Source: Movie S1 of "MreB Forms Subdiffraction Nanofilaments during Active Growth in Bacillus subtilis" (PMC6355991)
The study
The authors use TIRF and super-resolution SIM-TIRF microscopy to examine the size, orientation and movement of MreB assemblies in live B. subtilis, a rod-shaped bacterium, in strains producing different amounts of MreB and in different growth phases. MreB is thought to act with the machineries that build the lateral cell wall.

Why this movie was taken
It compares one strain, RCL238, in two growth phases. Its only MreB is a GFP fusion made from a xylose-inducible promoter (0.5% xylose, LB medium, 37 °C). The grey signal is GFP-MreB; TIRF shows only the side of the cell near the coverslip. Left, labelled Expo: exponential phase, one image per second for 1 min. Right, labelled Stat: stationary phase, one image every 2 s for 2 min. The two sides play together, so Stat runs twice as fast as Expo relative to real time. No scale bar or clock is shown.

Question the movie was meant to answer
What do GFP-MreB assemblies look like, and how do they move, in each growth phase?

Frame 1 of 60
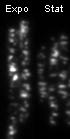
MreB is an actin-like protein that polymerises with ATP into short filaments lying on the inner face of the membrane. Work in B. subtilis and other rods links these filaments to the Rod complex (MreC, MreD, RodZ, the glycosyltransferase RodA and class B transpeptidases such as PBP2A and PbpH), which inserts peptidoglycan into the side wall. Filaments tend to align along the most curved direction, around the girth, and wall synthesis itself drives them round, since blocking it stops them. Their motion therefore reports on active elongation machinery, and the experiment asks whether their form and motion change when growth slows in stationary phase.

In this frame, MreB in both phases is split into many separate assemblies along the cell's long axis, with no continuous helix visible. The exponential cells carry mostly compact or slightly oblique patches, a few much brighter, which may be larger assemblies or several unresolved neighbours. The stationary cells also have patches, but more of their assemblies are bars lying across the cell, stacked like rungs in the leftmost one, consistent with longer filaments or with short ones lined up below the diffraction limit. One frame cannot show whether any are moving, so synthesis activity remains open.

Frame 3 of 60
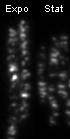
MreB assemblies in the exponential cells are already being rearranged, while most in the stationary cells hold their pattern, even though twice as much real time has passed there (about 4 s against 2 s). Near the upper end of the left exponential cell, compact patches give way to fainter, oblique or transverse ones, mostly in the last second. In its neighbour, a broad bright mass resolves into separate spots. The brightest exponential assemblies keep their place along the cell, so mobility is not uniform.

Processive MreB in B. subtilis typically moves at tens of nanometres per second, too slow to carry a patch across the cell in one second. The abrupt reshaping therefore probably includes short filaments overlapping differently, binding or leaving the membrane, or diffusing; a slight cell tilt is also possible.

Stationary MreB is not frozen: the bright cluster in the middle cell changes shape, but the stacked bars beside it barely move. This interval is too short to infer lower wall synthesis.

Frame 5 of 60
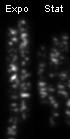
MreB in the exponential cells keeps redistributing mainly around the girth, as expected if wall synthesis is pulling assemblies along hoops. In the right exponential cell the brightest patch spreads into an even bar across the cell without moving along it. In its neighbour, the peak of the upper bright patch shifts a fraction of the cell's width in 2 s, while the lower bright patch slides more slowly the opposite way. That is compatible with processive motion, but filaments sliding past others or unequal exchange of subunits would look similar.

Not all exponential changes fit hoops: near the left cell's upper end, bands resolve into compact spots, and beside it two patches merge into a curved band, probably as unresolved filaments overlap differently. A pair of nearby spots stays put. The full-width bar also weakens the first note's contrast, since exponential MreB can look bar-like too.

Over 4 s, most stationary rungs hold their places, one thin transverse bar shortens to a spot and the bright cluster reshapes. Two assemblies in the middle cell do shift: a faint isolated spot above the cluster and the lowest member of an oblique chain both move away from the leftmost cell, by about a fortieth to a thirtieth of the cell's width per second with little axial drift. Slow transport would do this, so stability there is uneven.

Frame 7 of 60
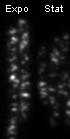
MreB in the exponential cells goes on reorganising round the girth, without assemblies travelling along the cell. In the left cell, the brightest assembly changes from an oblique patch to a compact spot while its peak slides toward the outer flank, by about a twenty-fifth of the cell's width per second, the steady heading it has held since the first frame; a fainter arm on its inner side sharpens into a short bar. Two superimposed filaments drawing apart on neighbouring hoops would look like this, though subunit exchange could contribute. In the neighbouring cell, two weak spots become linked into a bent transverse band, while the full-width bar grows more compact as its peak shifts slightly toward the far flank. Slow wall-driven movement may therefore underlie some of these changes in shape.

Stationary MreB keeps its rungs for another 4 s, but the lowest member of the middle cell's oblique chain fades after moving steadily to the flank, and a band in the cell beside it weakens. Nearby assemblies persist, so uniform bleaching is unlikely; curving out of the TIRF field could explain the first loss, and local disassembly the second. The isolated spot above the bright cluster keeps its slow heading and has now crossed about a third of the cell's width, so some stationary filaments are probably still being transported.

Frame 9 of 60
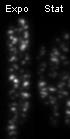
MreB in the exponential cells now shows changes that build steadily over 2 s, so they are probably real filament dynamics rather than flicker. In the left cell, the arm beside the brightest assembly tightens into a spot, brightens and edges inward from the flank, while its neighbour dims and shifts the same way, toward the outer flank. The two stay distinct, which favours separate filaments over one rotating. A filament carried round the girth toward the coverslip would brighten like this in TIRF, though subunit addition is also possible.

In the adjacent cell, the bent band formed from two weak spots continues condensing, through an oblique bar to one bright spot. MreB filaments are known to circle in both directions, so two may be converging on nearby hoops; loss of the band's ends could look the same. The full-width bar below dims and tilts slightly.

Stationary MreB keeps its rungs over 4 s. One short bar beside them brightens in place, and a thin band farther over weakens and breaks up, suggesting local exchange. The isolated spot high in the middle cell instead creeps on toward the same flank and dims, as expected for a slowly transported filament curving out of the TIRF field.

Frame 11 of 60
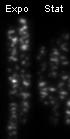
MreB in the left exponential cell now gives the clearest sign yet of wall-driven travel. The brightest assembly, which had moved in from one flank, keeps the same heading, stepping roughly a sixteenth of the cell's width per second with almost no shift along the axis. In a typical B. subtilis cell that is about 55 nm per second, the average reported for directed MreB patches in LB (PMC5467245). Its neighbour moves the same way and fades as it nears the outer flank, more like a filament curving out of the TIRF field than one dissolving in place.

In the adjacent cell, the assembly that had condensed is compact for a second, then reopens with its tilt mirrored. Two filaments passing in opposite directions on adjacent hoops would do this, favouring convergence over simple loss of the ends. A patch higher in the left cell flips similarly, though subunit exchange could mimic both.

Stationary MreB keeps its rungs over 4 s, while two bands in a cell farther over brighten almost in place and the middle cell's lowest spot fades. Lower in that farther cell, two neighbouring assemblies brighten while moving in opposite directions, each by about a twenty-fifth of the cell's width per second. Stationary filaments can thus still be carried both ways round the girth, besides gaining and losing signal.

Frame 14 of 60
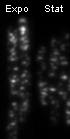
MreB in the left exponential cell provides a second candidate for wall-driven travel. Near the upper end, an assembly's peak shifts toward the outer flank over the first 2 s, by slightly under a tenth of the cell's width per second with little axial drift, before breaking into a dimmer chain. In the adjacent cell, two joined oblique spots steadily draw together into one bright focus above a smaller one; filaments converging on nearby hoops could sum their signals this way, though local recruitment is also possible. Farther down, the full-width bar breaks up and a compact spot emerges just above it, so assemblies are being lost as well as gathered.

Stationary MreB keeps its main rungs over 6 s while one patch farther over brightens almost in place. Below that patch, the two assemblies moving in opposite directions now pass each other on neighbouring hoops, each by about a thirtieth of the cell's width per second, and dim as they separate. Uneven subunit loss could not easily shift two neighbours opposite ways at similar rates, so slow transport is the better explanation. It resembles the crossings in growing cells, but is slower.

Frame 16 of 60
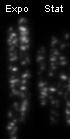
MreB in the exponential cells now moves round the girth in both directions within one cell, as expected if separate synthesis complexes pull short filaments independently. Near the upper end of the left cell, a peak shifts inward by about a tenth of the cell's width per second without axial drift, and its oblique chain reverses tilt. Farther down, a spot moves more slowly toward the outer flank while brightening, perhaps as more of the filament enters the TIRF field or subunits join.

The adjacent cell's bright focus dims and reopens into an oblique bar. This supports transient filament overlap over lasting recruitment, though disassembly could contribute. Below, a looped patch becomes a streak along the cell axis, probably several unresolved hoops rather than one longitudinal filament.

Stationary MreB keeps its main rungs over 4 s. The two assemblies that crossed continue apart, by about a fiftieth of the cell's width per second, and dim near opposite flanks, as expected for filaments curving out of the TIRF field, though subunit loss could contribute. A spot in the middle cell drifts toward the leftmost cell at a similar pace.

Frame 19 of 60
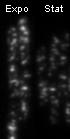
MreB in the left exponential cell now shows two assemblies passing on neighbouring hoops, stronger evidence than tilt changes that separate synthesis complexes can pull filaments in opposite directions. The bright mid-cell spot keeps moving toward the outer flank, at about a sixteenth of the cell's width per second, while a fainter spot just above moves inward at a similar rate. After 3 s they lie stacked, still distinct, so a single rotating filament is less likely.

In the adjacent cell, the bright spot that succeeded the full-width bar and the oblique bar above it both shift toward the far flank with little axial drift. Higher up, a spot and its faint side arm condense into a brighter oblique bar, probably by filament convergence or subunit gain.

Stationary MreB remains more static over 6 s: two bright bars hold position. The rungs are not permanent, however, as the lower ones dim and blur. The spot below them does not simply vanish: it has slid steadily across the leftmost cell toward its outer flank, by about a fortieth of the cell's width per second, and fades there. Slow transport and local turnover therefore both occur.

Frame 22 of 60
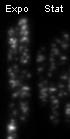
MreB filaments in the left exponential cell complete the crossing described earlier. The two stacked mid-cell spots separate steadily, the lower toward the outer flank and the upper toward the neighbouring cell, at slightly under a tenth of the cell's width per second. This directional separation supports independent pulling by synthesis complexes on adjacent hoops. Both dim, probably as they curve out of the TIRF field, though subunit loss could contribute. An oblique bar just above follows the outer flank and fades similarly, while near the cell's upper end a faint spot moves inward from the outer flank and brightens, as expected for a filament entering the field. The brightest assembly, near the bottom of the same cell, instead compacts and brightens in place, so coupling to synthesis may vary.

Stationary MreB keeps its main bars over 6 s, with some spots brightening almost in place, while the leftmost cell's rungs go on dimming. In the cell farther over, a bar slides steadily toward the middle cell by about a thirtieth of the cell's width per second without axial drift, and high in the middle cell a spot drifts to the flank and fades. A minority of stationary filaments is probably still being pulled.

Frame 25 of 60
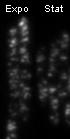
MreB in the left exponential cell gives another case of filaments pulled in opposite directions on neighbouring hoops. In the bright cluster near its upper end, the lower spot moves toward the outer flank at about a seventeenth of the cell's width per second, with almost no axial drift, while the peak above it shifts inward. The upper shift is less clean, because that peak also merges with a side arm and slides slightly along the axis.

In the adjacent cell, two faint assemblies draw together into one brighter focus over 3 s, probably filaments converging, though recruitment could add signal. The brightest assembly near the bottom of the left cell dims and spreads, so its earlier compaction was temporary and more like transient overlap than stable growth.

Stationary MreB keeps its main bars over 6 s. One spot in the middle cell brightens in place, and two neighbouring spots farther over join into an oblique bar, by subunit gain or short local movement. Just above them, the bar that has been sliding toward the middle cell keeps its heading and rate, and dims as it reaches the flank, so slow travel is now sustained there for many seconds.

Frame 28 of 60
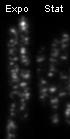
MreB in the second exponential cell now shows opposed movement on neighbouring hoops, so independent pulling by wall-synthesis complexes is not confined to the left cell. At its upper end, the brightest assembly shifts steadily toward the far flank while the spot just below moves the other way, each by about a twentieth of the cell's width per second, until they lie stacked but distinct. Below them, oblique bars fade nearly in place, probably by disassembly or detachment. A diffuse patch farther down condenses into a bright focus elongated along the axis, which filaments lining up on adjacent hoops could produce, though recruitment could add signal. In the left cell, the lower spot of the upper cluster continues outward and dims, while the peak above it splits, so that peak's earlier inward shift was probably not one filament travelling.

Stationary MreB keeps its main bars over 6 s. The middle cell's lowest pair becomes one spot as one member fades, again suggesting local turnover; sharper bars elsewhere may partly reflect focus.

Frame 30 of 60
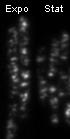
MreB filaments at the upper end of the second exponential cell now pass each other, strengthening the case for independent pulling by wall-synthesis complexes. The brightest assembly continues toward the far flank, while the spot below keeps moving the opposite way, at about a twentieth of the cell's width per second or less. Another opposed pair appears in the left cell: a bar forms around a spot, brightens and shifts toward the outer flank by slightly under a tenth of the cell's width per second, while the weaker spot just below moves inward at a similar pace.

At the left cell's upper end, the bright oblique assembly spreads into a faint bent band within 2 s. This is probably filaments separating or detaching, since one transported filament should stay compact. The axially elongated focus in the second cell keeps its shape but drifts toward the far flank by about a twentieth of the cell's width per second, as filaments on adjacent hoops moving together would do.

Stationary MreB keeps its main bars over 4 s. An oblique bar shortens to a spot and another assembly divides in place, consistent with local remodelling rather than sustained travel.

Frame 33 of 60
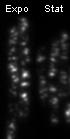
MreB in the middle of the second exponential cell gives another opposed pair on neighbouring hoops. A faint, poorly resolved patch separates steadily into two spots, the upper moving toward the far flank at about a twentieth of the cell's width per second and the lower the opposite way, roughly twice as fast. Just above, the axially elongated focus keeps drifting toward the far flank at its earlier rate; filaments on adjacent hoops moving together could explain this.

Lower in that cell, two irregular patches condense into bright foci, probably by convergence or subunit gain. In the left cell, the outward-shifting bar lengthens and then splits into two spots, so it was probably more than one filament.

Stationary MreB keeps most of its bars over 6 s but is remodelled locally: in the cell farther over, one spot fades into a faint band while short rungs appear around a nearby bar, suggesting turnover. In the leftmost cell, a faint spot above the rungs creeps away from the outer flank by about a sixtieth of the cell's width per second, so slow transport may continue as well.

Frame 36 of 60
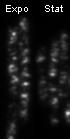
MreB filaments in the second exponential cell spread out again where they had condensed. The upper of its two newly formed bright foci dims steadily over 3 s, broadening through a triangular shape into an oblique bar with a faint spot above it. That reversal favours filaments meeting and parting on nearby hoops over lasting subunit recruitment, though detachment may contribute to the dimming. Farther up, the axially elongated focus draws out obliquely and nearly divides, supporting several filaments on adjacent hoops. The last note's mid-cell opposed pair is now doubtful, because within a second its spots join into an oblique bar that goes on brightening.

In the left cell, the lower assembly of the mid-cell pair shifts toward the outer flank beneath a nearly stationary neighbour, leaving a hooked pattern, while a faint patch near the upper end brightens steadily into a focus.

Stationary MreB keeps most positions over 6 s; the leftmost rungs and one thin bar dim in place, from turnover or focus. In the cell farther over, however, one of the newly formed short rungs slides toward the middle cell by about a twenty-fifth of the cell's width per second with little axial drift, again as a slowly pulled filament would.

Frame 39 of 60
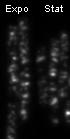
MreB filaments in the exponential cells keep moving round the girth, but at uneven speeds, as expected if each depends on its own synthesis complex. Near the left cell's upper end, the brightest spot shifts steadily toward the outer flank, by about a twentieth of the cell's width per second with almost no axial drift. A compact spot below it stays in place and sharpens, so it may be uncoupled or stalled.

In the second cell, an upper oblique assembly reverses its tilt over 3 s as its peak moves toward the left cell, probably as unresolved filaments slide past one another. Farther down, a bright spot creeps toward the far flank while a weaker arm becomes distinct behind it, consistent with two filaments separating. The lowest patch condenses in place, by convergence or recruitment.

Stationary MreB keeps its main bars over 6 s. In the cell farther over, a faint band gathers into a brighter spot while its peak shifts away from the middle cell by about a fortieth of the cell's width per second, so uneven subunit gain and slow transport both remain possible. The short rung that had been sliding the other way reaches the flank and fades.

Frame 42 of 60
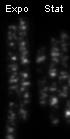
MreB assemblies in the exponential cells disperse as readily as they gather, which fits short filaments meeting and parting on nearby hoops better than lasting growth. In the second cell, the lowest focus dims and opens into a bent band over 3 s, so the condensation in the last note was temporary. In the left cell, the L-shaped mid-cell assembly loses its axial arm and resolves into a transverse bar with two peaks, supporting the view that axial streaks are several stacked hoops. Detachment could contribute to both.

Wall-driven travel still seems likely: a bright spot midway down the second cell shifts steadily toward the left cell by about a twentieth of the cell's width per second, without axial drift. The bar below hardly moves but becomes more even. The compact spot in the left cell stays put, still consistent with stalling.

Stationary MreB keeps its main positions over 6 s. In the middle cell, one spot extends into a transverse bar, probably by subunit gain or filament alignment, while the leftmost rungs sharpen again, from turnover or focus. Between the middle cell's main bars, a faint spot moves steadily away from the leftmost cell by about a thirtieth of the cell's width per second, so slow transport persists.

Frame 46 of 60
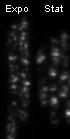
MreB in the left exponential cell resumes wall-driven travel after a pause. A bright compact spot, the one I had suspected was stalled, stays almost in place for about 9 s and then shifts toward the outer flank by slightly under a tenth of the cell's width per second, with almost no axial drift. Its synthesis complex may have been only temporarily idle; single-molecule work finds that elongation complexes often pause or reverse, apparently because opposed synthesis complexes pull on one filament (PMC11208587). The weaker arm it leaves behind suggests a second filament. At the cell's upper end, a transverse bar shortens into a spot that moves the opposite way.

In the second cell, faint patches resolve into two stacked spots that brighten and shift together toward the far flank, as expected for filaments entering the TIRF field, though recruitment could contribute. Farther down, the bright bar loses its inner end and becomes a spot near that flank, by transport or partial disassembly.

Stationary MreB keeps its main bars over 8 s. In the cell farther over, paired bands gather into one brighter oblique patch, while the middle cell's lowest spot fades in place, again indicating local remodelling.

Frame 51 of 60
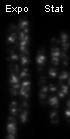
MreB in the second exponential cell now gives the clearest evidence that neighbouring hoops are driven independently. Near its upper end, four stacked spots shift sideways over 5 s with little axial drift: the first and fourth move toward the left cell, the two between them toward the far flank. Their rates differ, from about a fortieth to a sixteenth of the cell's width per second. A tilting cell or focus drift would move all four together, so this pattern fits separate synthesis complexes pulling short filaments.

In the left cell, two faint upper spots merge; a brighter spot then emerges on the outer side with a weak inner tail, probably after filaments pass. Below, the outward-moving spot fades at the flank while its inner arm becomes the main spot, supporting a second filament there.

Stationary MreB keeps its main positions over 10 s. The leftmost rungs dim, a rung under the middle cell's main bar brightens, and the isolated oblique patch curls in place, from local turnover or partly focus.

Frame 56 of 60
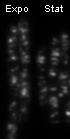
MreB in the second exponential cell keeps being pulled in opposite directions on neighbouring hoops. Near its upper end, one spot shifts steadily toward the left cell by about a twentieth of the cell's width per second, without axial drift. Farther down, an oblique assembly moves toward the far flank at about a seventeenth for 3 s and then slows, while the spot beneath drifts the other way and fades. The slowing may come from a synthesis complex faltering, though reduced apparent motion near the curved flank is possible. Between them, looped assemblies condense into one focus, probably by convergence.

In the left cell, the upper spot loses its inner tail and compacts, and a faint band above it gathers into a new spot, by filament entry into the TIRF field or recruitment.

Stationary MreB keeps its main positions over 10 s. Rungs sharpen in several cells at once, pointing partly to focus, but the middle cell's lower cluster gains a spot locally. Two faint assemblies also creep steadily round the girth, one above the leftmost rungs toward the outer flank and one rung in the middle cell toward the leftmost cell, each by about a sixtieth of the cell's width per second, slower than any exponential traveller described here.

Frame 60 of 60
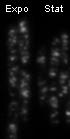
MreB in the left exponential cell ends with a clean opposed pair near its upper end, again fitting independent pulling by synthesis complexes. The outer-flank spot moves steadily inward by slightly under a tenth of the cell's width per second with almost no axial drift, leaving a faint remnant, probably a second filament. The spot above it pauses, then moves outward more slowly.

In the second cell, two stacked spots shift toward the far flank and dim, as expected for filaments curving out of the TIRF field. Above them, a two-peaked band gathers into one bright focus, by convergence or recruitment.

Stationary MreB keeps its main positions over 8 s, although the leftmost cluster dims and flattens, from turnover, bleaching or focus. The two slow movers, one above the leftmost rungs and one in the middle cell, keep their headings by about a fortieth of the cell's width per second and dim toward the flank. Across 2 min, most stationary assemblies brighten, fade and reshape in place, but a minority have been carried round the girth in either direction. Most are therefore probably uncoupled from active synthesis or stalled, while a few may still be driven slowly; wall synthesis itself was not measured.

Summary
MreB forms short membrane-bound filaments that, from other work, are carried around the cell by wall synthesis. In exponential cells, separate GFP-MreB assemblies constantly rearranged over 59 s, and the pattern lost half its frame-to-frame similarity in about 3 s. Many moved around the girth, typically by about a twentieth of the cell's width per second (roughly 45 nm per second for a 0.9 µm cell), with little drift along the axis. Neighbours crossed in opposite directions at 18–21 s, and four stacked spots moved independently at 45–50 s. Foci also gathered and dispersed, probably through filaments meeting and parting, although recruitment and detachment remain possible.

Stationary assemblies changed more slowly: the pattern took about 11 s to lose half its similarity, and most brightened, faded or reshaped in place. A minority travelled steadily round the girth, in both directions, by about a fiftieth of the cell's width per second, including a pair that crossed at 16–30 s. Over the whole 118 s the pattern was substantially remodelled. The leftmost rungs, clear at 0 s, had largely dispersed by 76 s, while a bar in the middle cell and a bright site at the field edge stayed near their original places. Turnover, slow transport, bleaching and focus changes could all contribute.

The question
The movie answers this in part. In both phases, GFP-MreB forms discrete patches and transverse or oblique bars rather than a continuous helix. Stationary cells have more ladder-like bars at first (frame 1), but exponential cells also contain bars (frames 5 and 39), so shape does not separate the phases cleanly, and filament length is unresolved. Exponential assemblies move around the girth in both directions (frames 19–22, 28–30, 46–51 and 56–60), with some pausing. Stationary assemblies are mostly static, but some move around the girth too, at less than half the exponential speed (frames 1–10, 9–16, 17–25, 31–40 and 50–60). The difference between phases is therefore one of proportion and speed: fewer moving assemblies, moving more slowly, not a complete stop. Few cells, no scale bar and unresolved neighbours limit the comparison.

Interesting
1. Neighbouring exponential assemblies move in opposite directions (frames 19–22 and 46–51), which suggests that synthesis complexes pull filaments independently. I am confident of the opposed movement, less so of its cause. Tracking GFP-MreB together with labelled RodA or PBP2A, before and after blocking wall synthesis, would test this.

2. An exponential spot stays put for about 9 s and then travels (frames 34–46), possibly because a synthesis complex stalls and restarts. Single-molecule work reports frequent pauses and reversals, explained by a tug-of-war between opposed synthesis complexes (PMC11208587). My confidence is moderate, since spots may have exchanged identity. Sparse single-filament labelling with faster imaging could show whether pauses coincide with loss of a synthesis enzyme.

3. Stationary cells seem to hold two kinds of MreB side by side. The middle cell's bar and the bright edge site persist near their places (frames 1, 11, 25, 39 and 60), while nearby assemblies cross a neighbouring cell slowly (frames 9–16 and 17–25). The slow ones may still be driven by residual wall synthesis; in growing B. subtilis, MreB patch speed falls with growth rate (PMC5467245). I am fairly confident of both behaviours but unsure of their causes. FRAP would show whether the persistent bars exchange subunits, and blocking wall synthesis in stationary phase, alongside pulse labelling with fluorescent D-amino acids, would show whether the slow travel depends on new wall.

